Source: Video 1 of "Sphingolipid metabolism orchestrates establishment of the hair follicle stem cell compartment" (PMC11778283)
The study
The authors delete the enzyme ceramide synthase 4 (CerS4) in mouse epidermis with keratin-14-Cre and study hair follicle stem cells in the skin, in organoids and in isolated keratinocytes.

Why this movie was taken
It compares calcium signals in living primary keratinocytes, grown first as organoids to enrich for hair follicle stem cells and then plated on thick Matrigel. Three panels, left to right: control (Ctr); CerS4-deleted (CerS4 Epi-/-); CerS4-deleted cells transfected with HALO-tagged CerS4. Green is the calcium dye Fluo-4 AM (brighter when calcium rises). Magenta in the right panel is most likely CerS4-HALO, labelled with a far-red HaloTag ligand; not every cell there is magenta. KN93 (5 µM), an inhibitor of the calcium-dependent kinase CaMKII, is added at 10 min. Spinning disk confocal, 60x. The printed clock runs from 00:00 to 59:30 (min:s), about 30 s per frame over 120 frames; the caption's "30 frames/second" does not fit this. Scale bar 10 µm.

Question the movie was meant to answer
How does the calcium signal behave over time in each of the three conditions, and does it change after KN93 is added?

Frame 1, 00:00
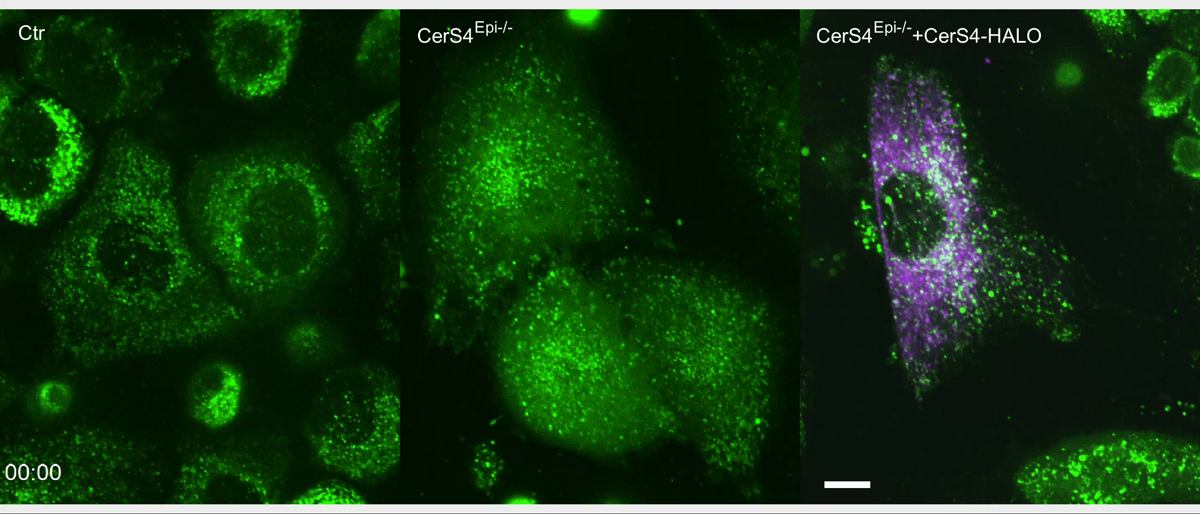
These keratinocytes, enriched for hair follicle stem cells, hold cytosolic calcium low by pumping it into the ER and out across the plasma membrane; release from stores or entry through channels raises it and can activate CaMKII through calmodulin. CerS4 is an ER enzyme that joins long acyl chains, mainly C18–C20 in other work, to sphingoid bases to make (dihydro)ceramides. Its loss could therefore alter the membranes in which pumps and channels work, or the supply of signalling lipids. The experiment asks whether deletion changes calcium behaviour, whether restored CerS4 reverses this, and whether blocking CaMKII at 10 min matters.

Before the drug, control cells carry Fluo-4 mostly in cytoplasmic puncta around darker nuclei, with little diffuse signal. The three large CerS4-deleted cells have puncta plus a stronger diffuse glow that hides their nuclei, suggesting higher resting cytosolic calcium, although dye loading or a focal plane missing the nucleus could contribute. The puncta are probably dye trapped in organelles, so the diffuse signal is the better calcium readout. In the rescued cell, CerS4-HALO fills the cytoplasm around an excluded nucleus, as expected for ER, and diffuse Fluo-4 is low. One frame cannot show whether any cell is oscillating.

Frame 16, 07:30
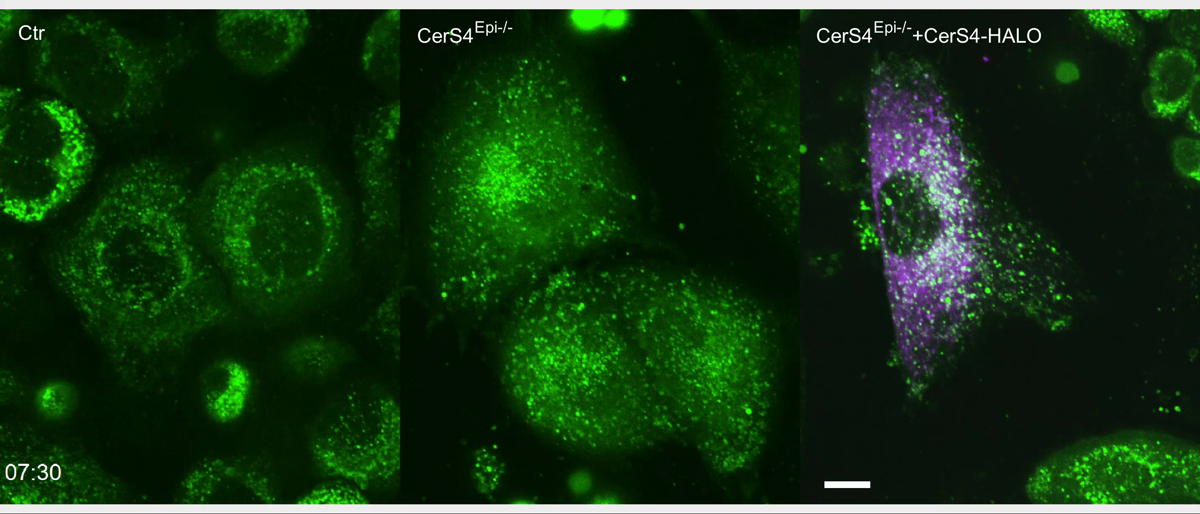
The CerS4-deleted cells are producing brief, cell-by-cell calcium rises before any KN93 is present. The left cell of the touching pair, glowing diffusely at the start, loses about a third of its signal by the next sample at 00:30. Its right neighbour then brightens by about a third at 02:30 and is dim again by 03:00. Because the two are out of phase and their puncta persist, changing illumination or dye loading is an unlikely cause. This corrects my earlier reading: in the left cell, at least, the strong glow was a transient rather than resting calcium. The upper cell holds a steady diffuse signal without a comparable transient.

Each rise probably reflects store release through IP3 receptors, perhaps with channel entry, and each fall reflects pumping back into the ER or out of the cell; the movie cannot separate these. Control cells and the CerS4-HALO cell show no comparable surge, although one control cell draws in its corners. This fits CerS4 restraining calcium activity, but one rescued cell and 30 s sampling, which can miss short spikes, make it tentative.

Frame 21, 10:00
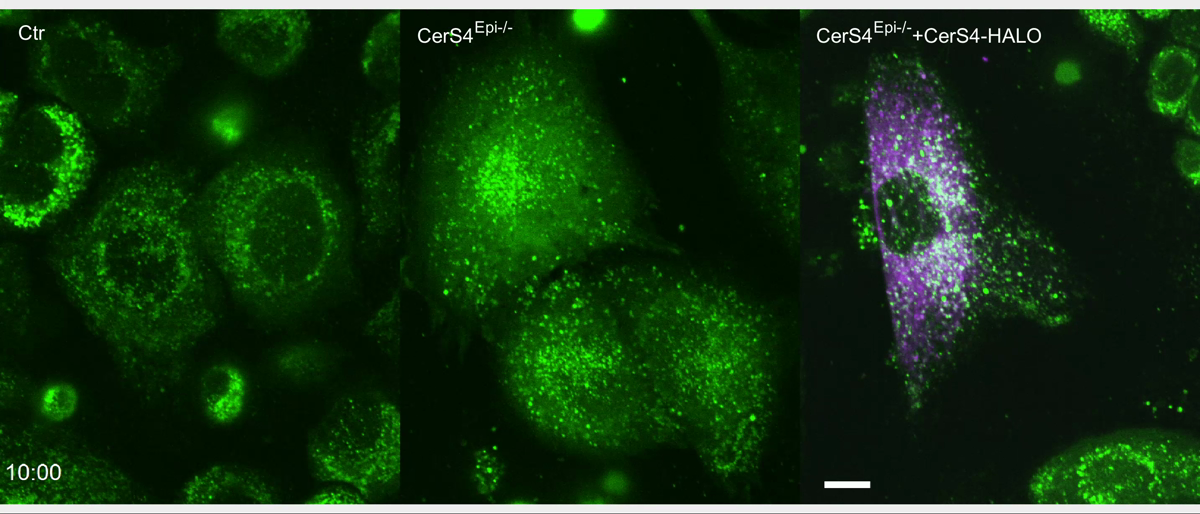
The CerS4-deleted cells stay the most calcium-active up to the moment of drug addition, though their changes are now smaller. The right cell of the touching pair gains a modest diffuse Fluo-4 glow at 09:00, keeps it at 09:30 and loses it by 10:00, while its left neighbour shows no matching rise. This is probably another release that the pumps cleared within a minute or so, again confined to one cell. The upper cell brightens by about a seventh at 10:00, so its diffuse calcium level is not fixed.

That last rise coincides with KN93 addition, but one frame cannot link it to CaMKII inhibition: similar rises came before the drug, and the inhibitor needs time to enter cells. A loose rounded body that appears among the control cells at 10:00 may have been carried in by fluid movement, so a mechanical response is also possible. The left control cell looks slightly brighter from 08:00 to 09:30, but the empty gap beside it brightens as much, so this is passing out-of-focus light rather than calcium. Control cells and the CerS4-HALO cell otherwise keep a steady, low diffuse signal, which makes this interval a useful baseline for the drug.

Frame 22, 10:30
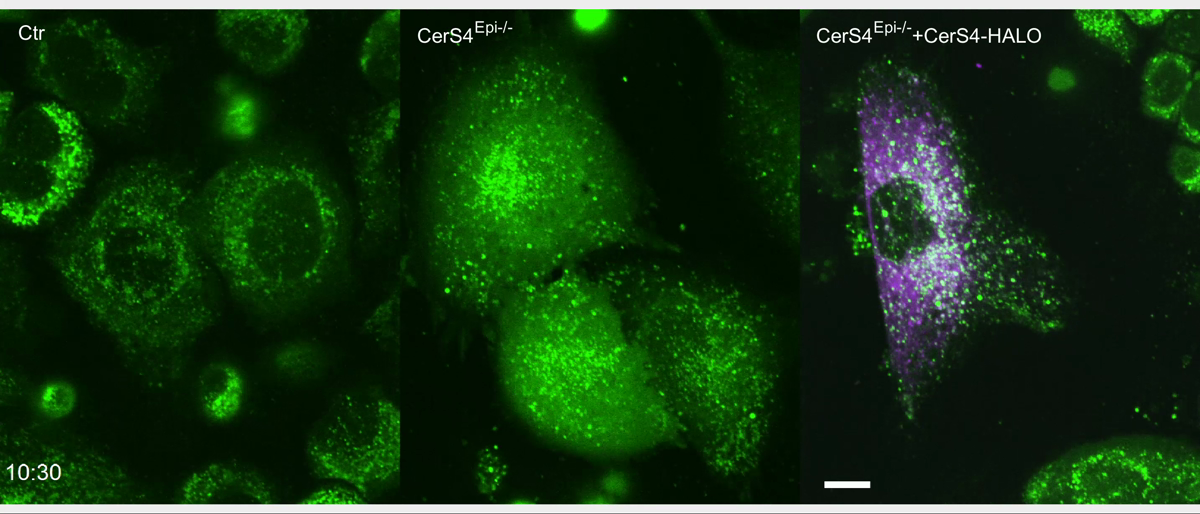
The left CerS4-deleted cell of the touching pair has fired a cell-wide calcium rise within one 30 s interval. Diffuse Fluo-4 now fills it from edge to edge and outlines its ragged border with the right neighbour, which stays dim. The upper cell, which had begun to brighten at 10:00, rises a little further at the same time, so two of the three deleted cells are active together, the upper one first and more weakly. Because the puncta persist and the glow stops at the shared border, a focus or illumination change is unlikely. The rise did not visibly cross into the right neighbour, so any gap-junction coupling was too weak to trigger it there.

Such an even rise probably reflects IP3-receptor release, perhaps with channel entry, spreading through the whole cytoplasm faster than the pumps can clear it. It comes just after KN93 addition, but this same cell was glowing diffusely before the drug, so spontaneous activity or a response to the fluid addition remains possible. Control cells and the CerS4-HALO cell show no comparable surge, so neither the addition nor KN93 has raised calcium in every condition so far.

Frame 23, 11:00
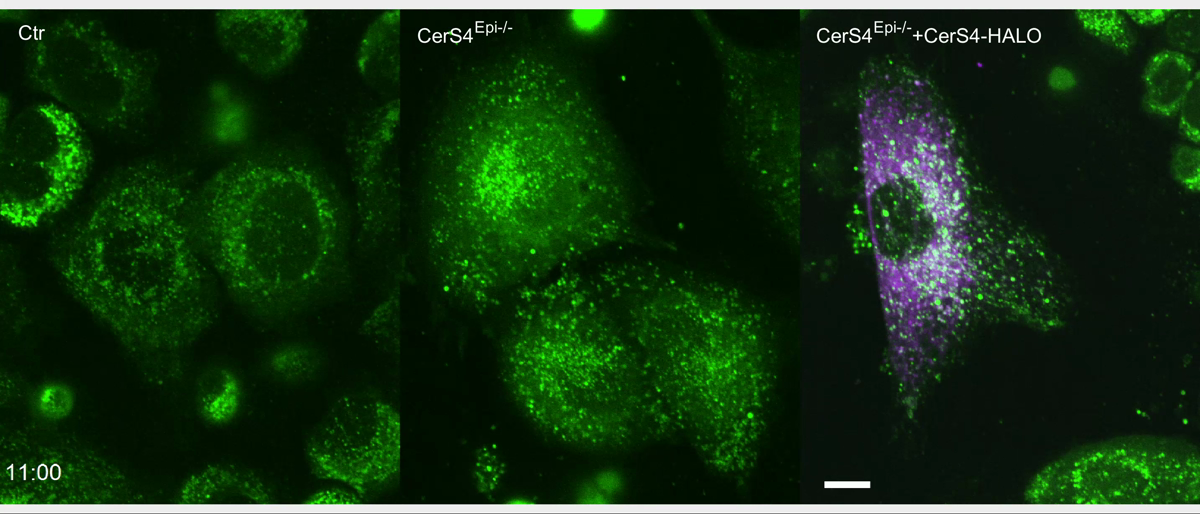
The left CerS4-deleted cell has ended its calcium surge as abruptly as it began: its edge-to-edge diffuse Fluo-4 has collapsed within 30 s, leaving the puncta on a dim cytoplasm. The whole event fits between 10:00 and 11:00, so it was a discrete transient, not a lasting calcium overload. Release has probably shut off, perhaps as high calcium closed IP3 receptors, while ER and plasma-membrane pumps cleared the cytosol. Clearance therefore still works in this cell without CerS4 and a minute after KN93 addition, which makes overly frequent triggering a likelier defect than failed pumping.

The upper cell also ends its smaller rise and is back at the diffuse level it held before the addition, so its brightening at 10:00 was a transient of about a minute. The right neighbour does not rise, so no signal visibly passed to it. Control cells and the CerS4-HALO cell remain steady and low. KN93 has not produced a sustained rise, but a minute is too short to judge CaMKII inhibition.

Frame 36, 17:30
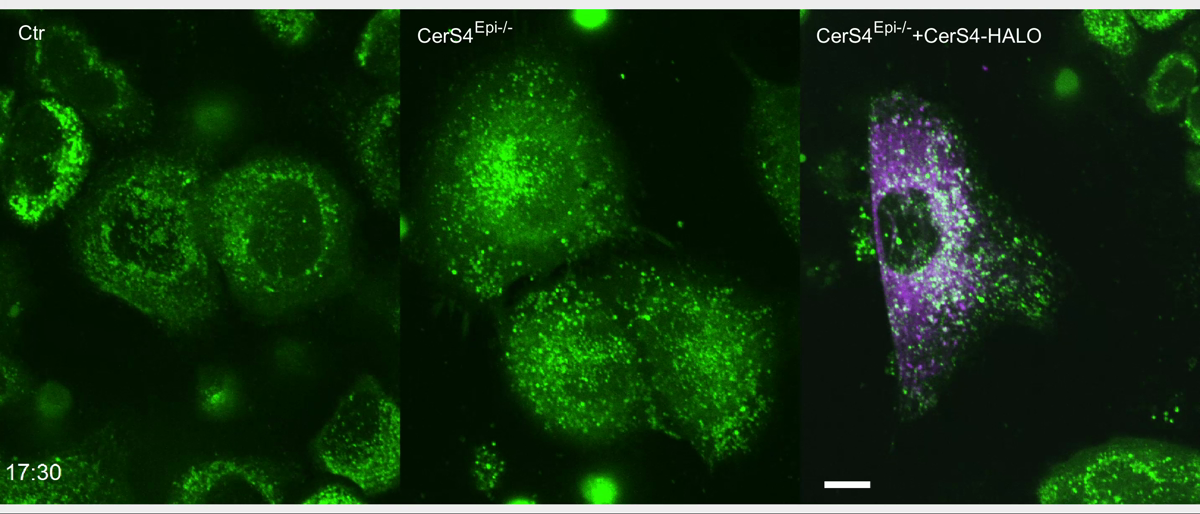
The CerS4-HALO cell fires a large calcium surge at 11:30, 90 s after KN93 addition and the first seen in this condition. Diffuse Fluo-4 roughly doubles in its nucleus, fills its cytoplasm and lights thin margins not seen before; by 12:00 it is back to puncta around a dark nucleus. The neighbouring cell in the same panel does not brighten, so an illumination change is unlikely. Restored CerS4 therefore does not abolish transients. The timing allows a response to the drug or the fluid, but the control cells show no surge, and one event cannot decide.

The CerS4-deleted trio fires no cell-wide surge after 10:30, although all three cells gain a little diffuse signal. KN93 has thus not lowered it after 7.5 min; the lull may be chance, since quiet stretches came before the drug too.

Cells in all three conditions also pull in. The left control cell, already shrinking before KN93, withdraws its lower tail by about 15:30 and rounds up. The CerS4-HALO cell starts drawing in its upper tip after its surge, and a deleted cell at the panel's edge recedes steadily from about 12:00. This probably reflects actomyosin contraction and weakened adhesion. The control and edge cells retract without a large calcium rise, so retraction does not require one.

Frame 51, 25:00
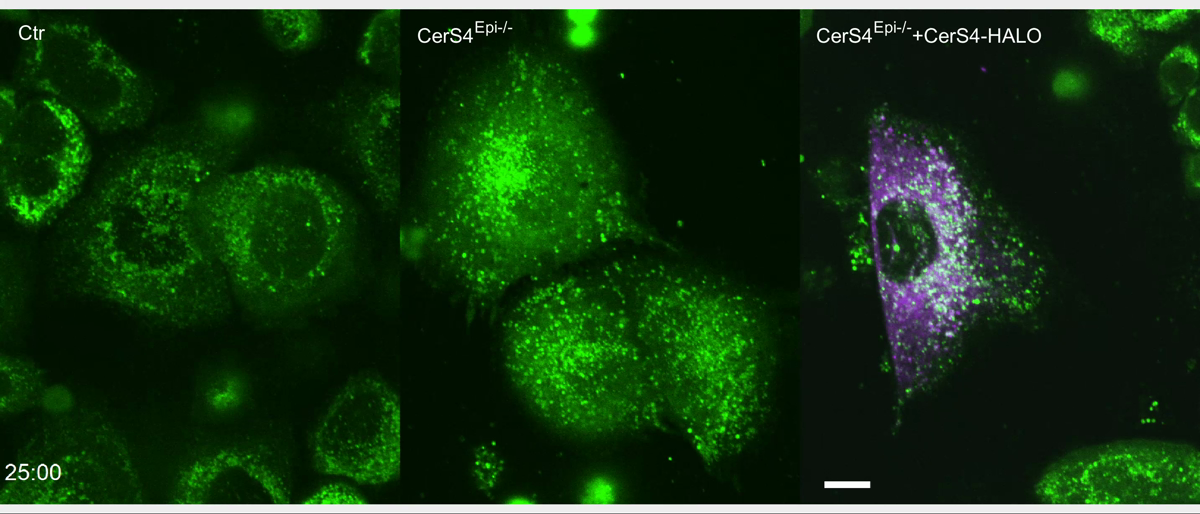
The CerS4-HALO cell fires a second calcium surge, 9.5 min after its first. At 21:00 diffuse Fluo-4 again fills its cytoplasm, its normally dark nucleus and its thin outer processes, but the nuclear rise is only about 60% of the one at 11:30; by 21:30 it has nearly gone. Neighbouring cells in the same panel do not brighten, so an illumination change is unlikely. Calcium probably left the ER or entered through channels, spread into the nucleus through its pores, and was then pumped away. Two surges mean that restored CerS4 has not silenced this cell, so the earlier hint of a rescue is weak. The surge also shows that 11 min of KN93 does not prevent release, though without an untreated cell it cannot show whether the drug promoted it.

The CerS4-deleted trio shows no comparable surge; instead its diffuse signal keeps creeping up by about a tenth. That may be slowly rising calcium or accumulating dye. The deleted cell at the panel's edge finishes the retraction it began at about 12:00 and has left the field by 20:00, while the CerS4-HALO cell pulls its upper tip in further. Control cells show no surge.

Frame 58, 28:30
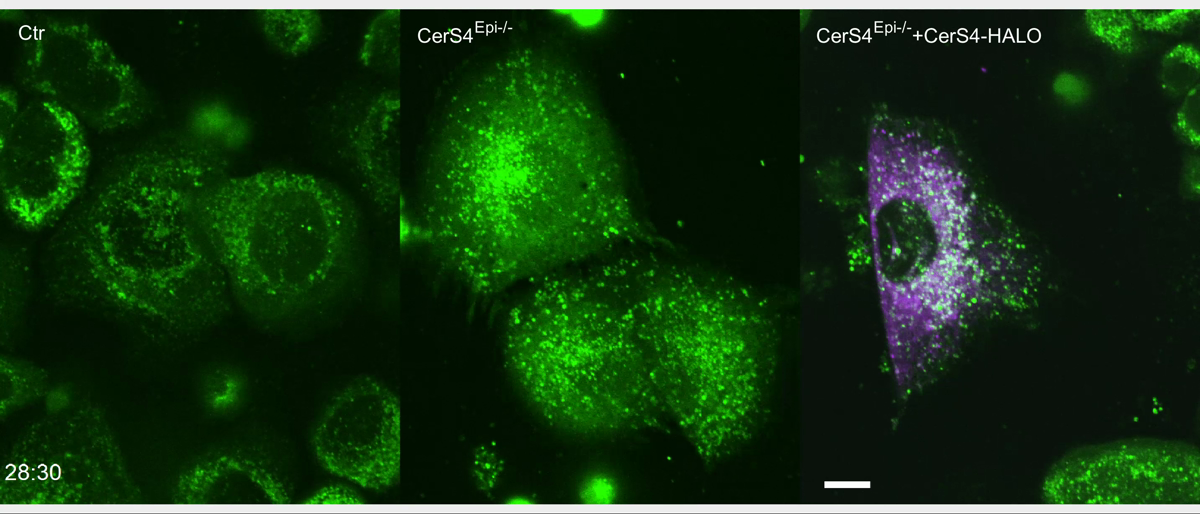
The cells are in a stretch without cell-wide calcium surges in all three conditions. The CerS4-HALO cell keeps its dark nucleus and punctate Fluo-4 after its 11:30 and 21:00 surges, so these were isolated events rather than the start of a visible fast oscillation; stores may need time to refill and IP3 receptors to recover, or the triggers may simply have been occasional. The CerS4-deleted upper cell is less quiet: its diffuse signal climbs by roughly a tenth from 27:00 to 28:00, then slips back partly at 28:30. This may be a small, slow calcium rise confined mainly to that cell. More than 18 min into KN93, the diffuse signal of the deleted cells has not fallen, so either ongoing CaMKII activity is not what sustains it, or it partly reflects dye load and cell thickness rather than calcium.

The gap between the upper cell and the pair narrows only slightly, continuing a slow closure, probably by actin-driven spreading. Control cells stay low. A lull in surges shared by every condition cannot be credited to KN93, and brief spikes could still fall between samples.

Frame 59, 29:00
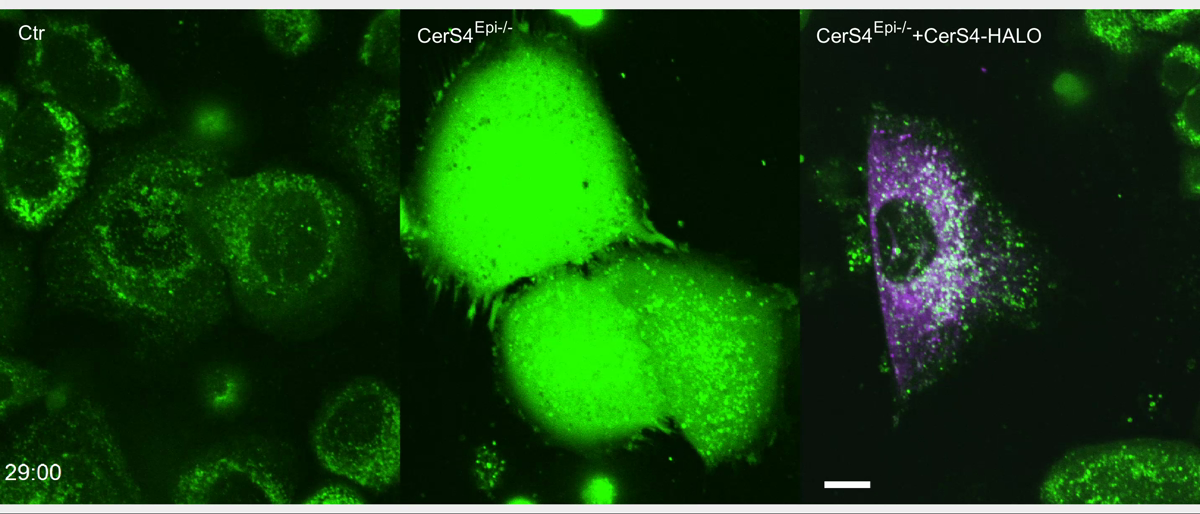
The three CerS4-deleted cells have fired a calcium surge together, the first time in this movie that all of them rise within the same 30 s interval. The response is graded. Diffuse Fluo-4 saturates the upper cell and fills its thin edge processes, nearly swamps the puncta in the left cell of the pair, and rises less in the right cell, where puncta still show. Nearby small bodies do not brighten, so an illumination change is unlikely.

At 10:30 only the upper and left cells rose together and the right one stayed dim, so this wider synchrony suggests a stronger shared trigger: perhaps released ATP acting on neighbours, gap-junction spread, or a common mechanical stimulus. The upper cell had been brightening slightly since 27:00 and responds most, so it may have led, but sampling hides which cell fired first. Clustered firing need not be abnormal, since about a third of calcium events in the basal layer of living mouse skin involve two or more neighbours (PMC10140546). The rise probably combines store release with channel entry.

Control cells and the CerS4-HALO cell stay low. At 19 min, KN93 clearly does not prevent large calcium rises in deleted cells; whether it promotes them is open, since no untreated cells are shown alongside.

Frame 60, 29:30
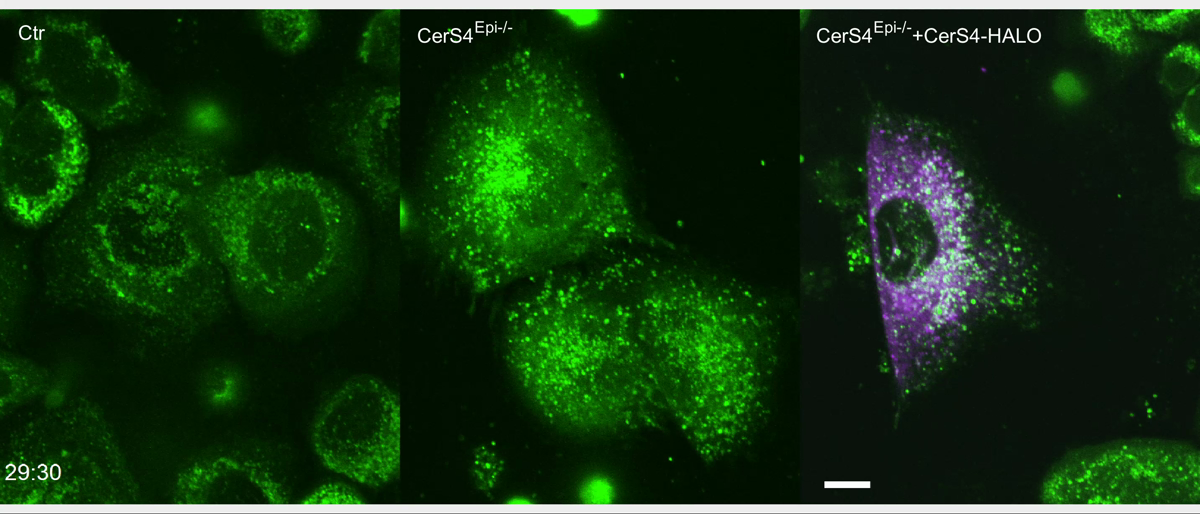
The three CerS4-deleted cells have ended their shared calcium surge together: diffuse Fluo-4 collapses within 30 s, even in the upper cell, where it had been saturated. Release has probably shut off while ER and plasma-membrane pumps cleared the cytosol. Rapid recovery from so large a rise, 19.5 min into KN93, extends the earlier evidence that these cells can still clear calcium without CerS4, though sampling is too coarse to compare rates with control.

The puncta reappear and the thin edge processes remain, now faint, so the cells probably kept their dye and attachments; gross membrane rupture is unlikely. The upper cell's puncta cluster beside a dim nuclear area, where the diffuse signal is now about a tenth below the level it held from 20:00 to 28:30 and near that of the first quarter hour. The pair falls only to about its level before the surge. Dye load or thickness therefore cannot fully explain the upper cell's recent extra glow, and part of it was probably calcium that the surge's end cleared.

Control cells and the CerS4-HALO cell stay low, so neither followed with a delayed surge.

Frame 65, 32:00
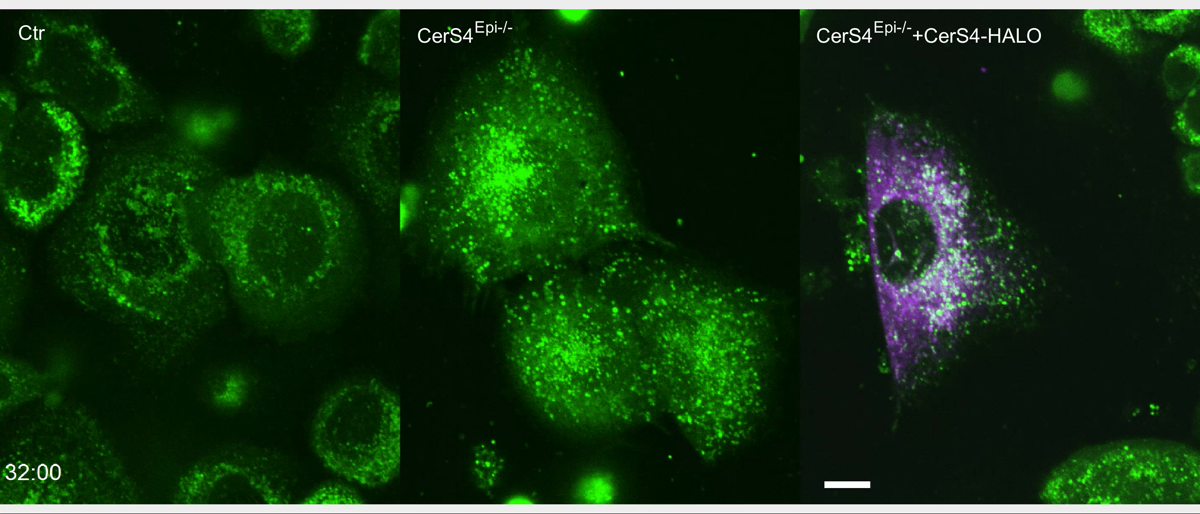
The CerS4-deleted cells stay calcium-quiet after their shared surge. Over 2.5 min no cell fills again with diffuse Fluo-4, and the upper cell does not regain a saturated glow. The 29:00 event has therefore not started visible, regular oscillations. Stores may be refilling while IP3 receptors recover, or the shared trigger may simply have passed; spikes shorter than the 30 s sampling could still be missed.

Their puncta keep rearranging, while most stay clustered in the middle of each cell, beside the nuclear area in the upper one. Persisting through a surge and its collapse, yet changing position, they behave like dye-loaded vesicles or other organelles, probably carried along microtubules, rather than local calcium sparks. Transport evidently continues after the surge, and the thin edge processes remain attached.

Control cells and the CerS4-HALO cell also stay low, so this shared lull, about 20–22 min into KN93, says nothing specific about CaMKII.

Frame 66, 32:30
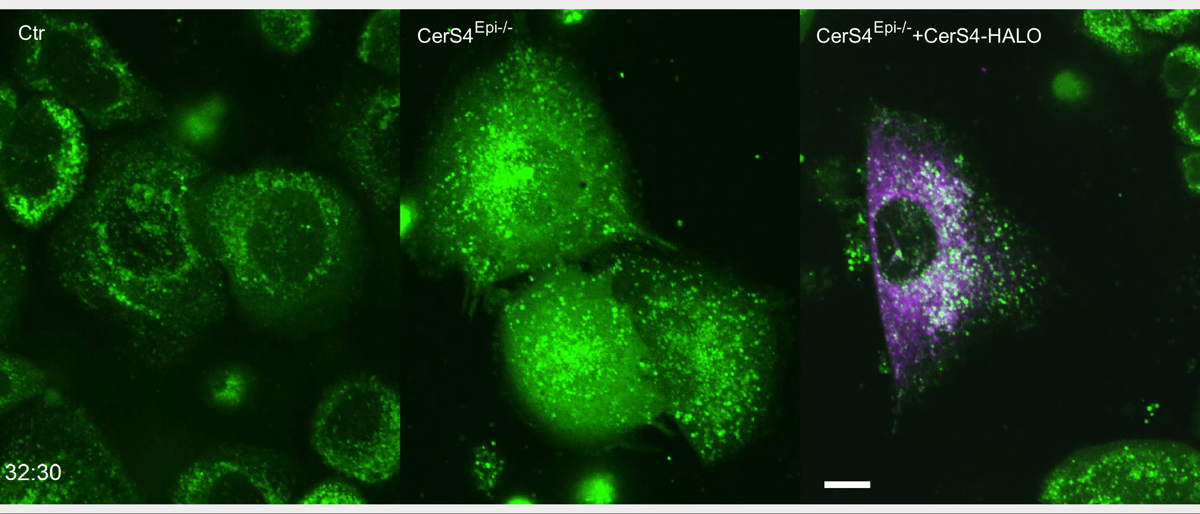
The left CerS4-deleted cell of the touching pair fires again, 3.5 min after the shared surge. Within 30 s diffuse Fluo-4 fills it from edge to edge and lights a smooth upper lobe that was barely visible before. The upper cell joins with a smaller rise that also brightens its thin edge processes. The right cell gains under a tenth and stays dim, so a change in illumination or focus is unlikely.

The left cell's stores and release channels have therefore recovered enough for another large event, probably IP3-receptor release with possible channel entry. The partners repeat those of 10:30: left cell strong, upper cell weaker, right cell almost silent, with the glow stopping at the right cell's border. The wider synchrony at 29:00 was thus not obligatory, and the upper and left cells may share a trigger more readily than the right one does. A diffusible signal such as ATP, with different sensitivity in each cell, could explain the partial response, as could coincident independent firing.

Control cells and the CerS4-HALO cell stay low. At 22.5 min, KN93 still has not silenced deleted cells, though the movie cannot show whether it changes their firing rate.

